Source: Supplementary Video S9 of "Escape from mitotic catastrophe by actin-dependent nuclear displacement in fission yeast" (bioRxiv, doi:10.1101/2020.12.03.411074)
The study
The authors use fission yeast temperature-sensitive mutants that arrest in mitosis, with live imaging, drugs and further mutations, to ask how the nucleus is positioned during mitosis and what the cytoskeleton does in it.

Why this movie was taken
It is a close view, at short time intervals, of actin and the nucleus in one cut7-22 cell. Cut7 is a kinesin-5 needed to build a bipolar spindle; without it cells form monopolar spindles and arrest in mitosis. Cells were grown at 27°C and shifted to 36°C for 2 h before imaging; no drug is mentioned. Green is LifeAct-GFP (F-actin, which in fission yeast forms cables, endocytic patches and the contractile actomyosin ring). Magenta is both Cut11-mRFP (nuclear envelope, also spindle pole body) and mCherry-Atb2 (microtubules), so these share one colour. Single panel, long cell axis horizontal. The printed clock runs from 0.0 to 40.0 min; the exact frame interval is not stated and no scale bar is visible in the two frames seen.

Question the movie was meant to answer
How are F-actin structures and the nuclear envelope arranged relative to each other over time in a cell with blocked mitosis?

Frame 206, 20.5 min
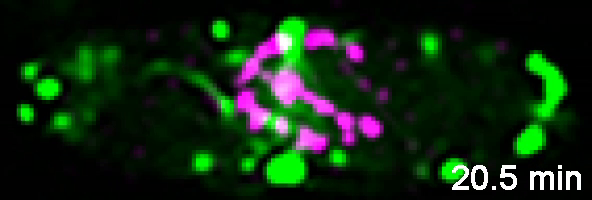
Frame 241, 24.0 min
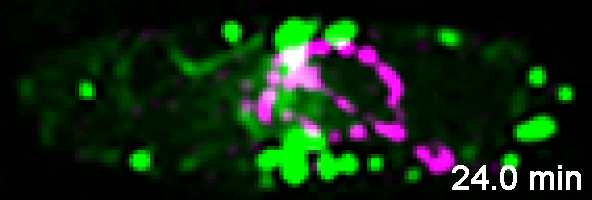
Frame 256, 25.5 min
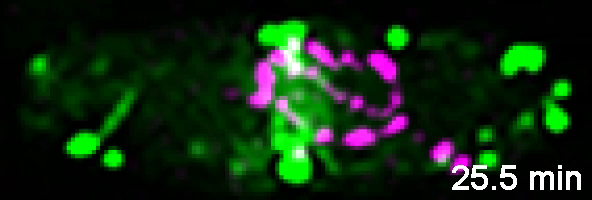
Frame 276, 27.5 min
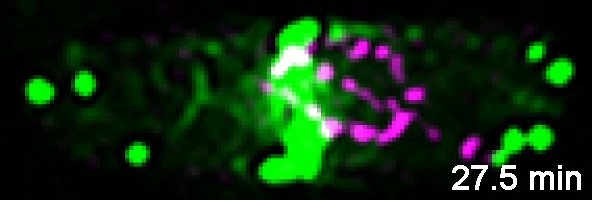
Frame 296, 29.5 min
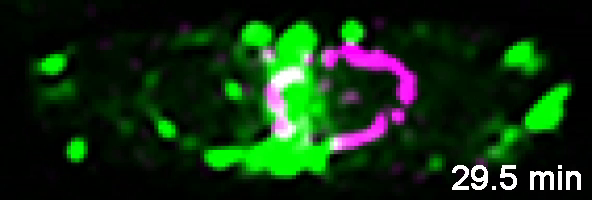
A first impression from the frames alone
The spindle mass shifts to one medial actin focus and appears to stay at the division plane while the nuclear body slides off. Seen: the dense Cut11/tubulin mass is near the nuclear centre at 19.5-20.5 min. Faint LifeAct haze lies between it and the medial foci at 18.0-20.5 min. By 21.5-22.5 min it overlaps one focus, just as medial actin enlarges and the oblique arm reaches the opposite envelope. From 24 to 30 min strong Cut11/tubulin overlap remains at the medial actin while the rest of the nucleus shifts toward one tip, and no comparable mass travels with the nuclear body. Inference: the unseparated poles may be lodged at or linked to the ring, so the nuclear body moves relative to them. Lodged poles would also give a microtubule bundle a backstop for pushing out the protrusion. Folded envelope trapped in the actin would look similar, because the markers share a colour.

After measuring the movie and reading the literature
Spindle pole probably not anchored to the ring
In one mitotically blocked yeast cell the stuck spindle lies against the forming division ring for about three minutes, but its compact form is then lost and the bright overlap left behind looks like nuclear envelope, while in none of three other displaced cells did the spindle stay at the ring as the nucleus moved away.

Not possible here: the decisive test, a pole marker, tubulin, envelope and ring in separate colours with depth in the same cell. What follows rests on one S9 cell and three comparison cells.

Fission yeast kinesin-5 (cut7) cells arrest with unseparated poles and a short intranuclear spindle. The first reader proposed that in Video S9 this spindle lodges at the forming ring while the rest of the nucleus slides away.

The contact is real. The compact magenta mass moves about 1 µm sideways inside the nucleus between 19 and 22 min and lies against the upper medial actin focus until about 24 min. But it was already in the ring plane (x about 286 against 289), so nothing was brought to the ring along the cell. During contact it drifts towards the displaced side, less than the nuclear body. After 24 min the compact object falls from about 560-1,170 px to zero or small residues, and the magenta channel shows a thin trailing envelope rim where the merge looks white. Overlap at 28-30.5 min, 62%, is matched by flipping magenta top to bottom, 61%; shifting it along the cell lowers it, so registration with the ring plane is real but not specific to one focus.

In 0 of 3 displaced cells does the mass stay at the ring. Only one, S4, is a direct test: the spindle lies within about 12 px of marked ring myosin for 8 min, while the nuclear centre is already off it, then ends about 50 px away; ring drift accounts for roughly half of that. In S2 and S10 the mass is off the ring from the first usable frames. In Fig 2D, one example cell, the bright pole leaves the centre line with the nucleus. With F-actin removed by LatA the mass stays near mid-cell anyway.

The backstop idea is not needed: in S2 and S4 protrusions appear when the spindle is already clear of the ring. Tethers from unanchored intranuclear microtubule ends are known and need no ring.

Against my reading: the mass lags the nucleus in S9 for about 3 min, and S4 shows a similar early association, so a brief pole-ring link in some cells is not excluded (7%). My reading, about 80%, is coincidence of position, then loss of the compact spindle, with trailing envelope left in the ring plane. Disassembly rather than defocus is inferred; no force or link was tested. "Not real" here means the persistent lodging, not the brief contact. The source text does not discuss it; its example images mostly show poles moving with nuclei. Low interest.

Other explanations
1. Poles linked to the ring for a few minutes (about 8%). For: contact and lag in S9 at 21-24 min; S4 mass near the ring for about 8 min. Against: S9 mass drifts with the nucleus; both associations end; S2 and S10 show none; a mass near mid-cell needs no ring (S5, LatA, x 329±6 px). Not tested directly: no pole marker, tubulin and ring in separate colours in one cell.
2. Pole persists at the ring after 25 min but hidden in the trailing rim (about 7%). For: shared colour, clipped actin, small thick residues at 25-29 min and again after 31 min. Against: no compact object resolved.
3. Actin as backstop for the protruding bundle (under 5%). For: the bundle runs from the mass to the protrusion at 20.5-27 min. Against, 2 of 2 clear cases: in S2 and S4 a tipward protrusion appears at 26-30 min with the mass about 40-58 px off the ring. An envelope-anchored pole could be backstop enough (inference).
4. Bleaching or defocus causing the loss of the mass. Total magenta changes modestly (6,493 at 20 min, 5,483 at 30 min), so bleaching alone is unlikely; defocus is not excluded, as I found no statement of z handling in the passages searched.
5. Later pinching of the trailing nucleus by the constricting ring (34-40 min): real, but about 10 min after the mass is gone.

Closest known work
PMC7814194 (opened at passages), the published version of the source, is nearest: same displacement; under low LatA, which removes cables but lets most cells assemble and constrict the ring, nuclei fail to displace. It cites protruding spindle microtubules pushing the nucleus in pkl1/msd1/wdr8 mutants. No pole-ring link in the passages read. Left as new: only the unproven brief pole-ring contact.
PMC1993828 (opened at passages): intranuclear microtubule bundles make a single envelope tether at an end lacking or not anchored to a pole body, while the pole-body end does not deform the envelope. Same kind of protrusion, no ring needed, different mutants.
PMC2953530 (opened at passages): nuclear division without spindle microtubules, includes cut7-446; different question.
PMC10047812 (not opened; abstract start): post-anaphase microtubule array attached to the ring through Mto1/Myp2; equatorial organising centres, not spindle poles in arrest.

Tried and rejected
Automatic nuclear outline by closing/filling jumped when the envelope was fragmented (area varied about threefold); those midpoints were not used. The S9 thick-object tracker confuses the mass with thick envelope before 18 min and after 24.5 min; even within 18-24 min it picked envelope in places (8-px opening at 19.0 and 22.0 min, both openings at 23.5 by y), so the larger opening was preferred there. The S2 spot tracker is not trusted after about 28 min, or at 6 min (+45 px, envelope); S10 points at 8 and 12 min (+13, +77 px) were discarded because the spot jumped to envelope outside the displaced body. These discarded points would have counted against my reading. Positive control: the tracker follows a visible compact mass through most of S4, and a fixed-window tracker in LatA movie S5 gave x 329±6 px.

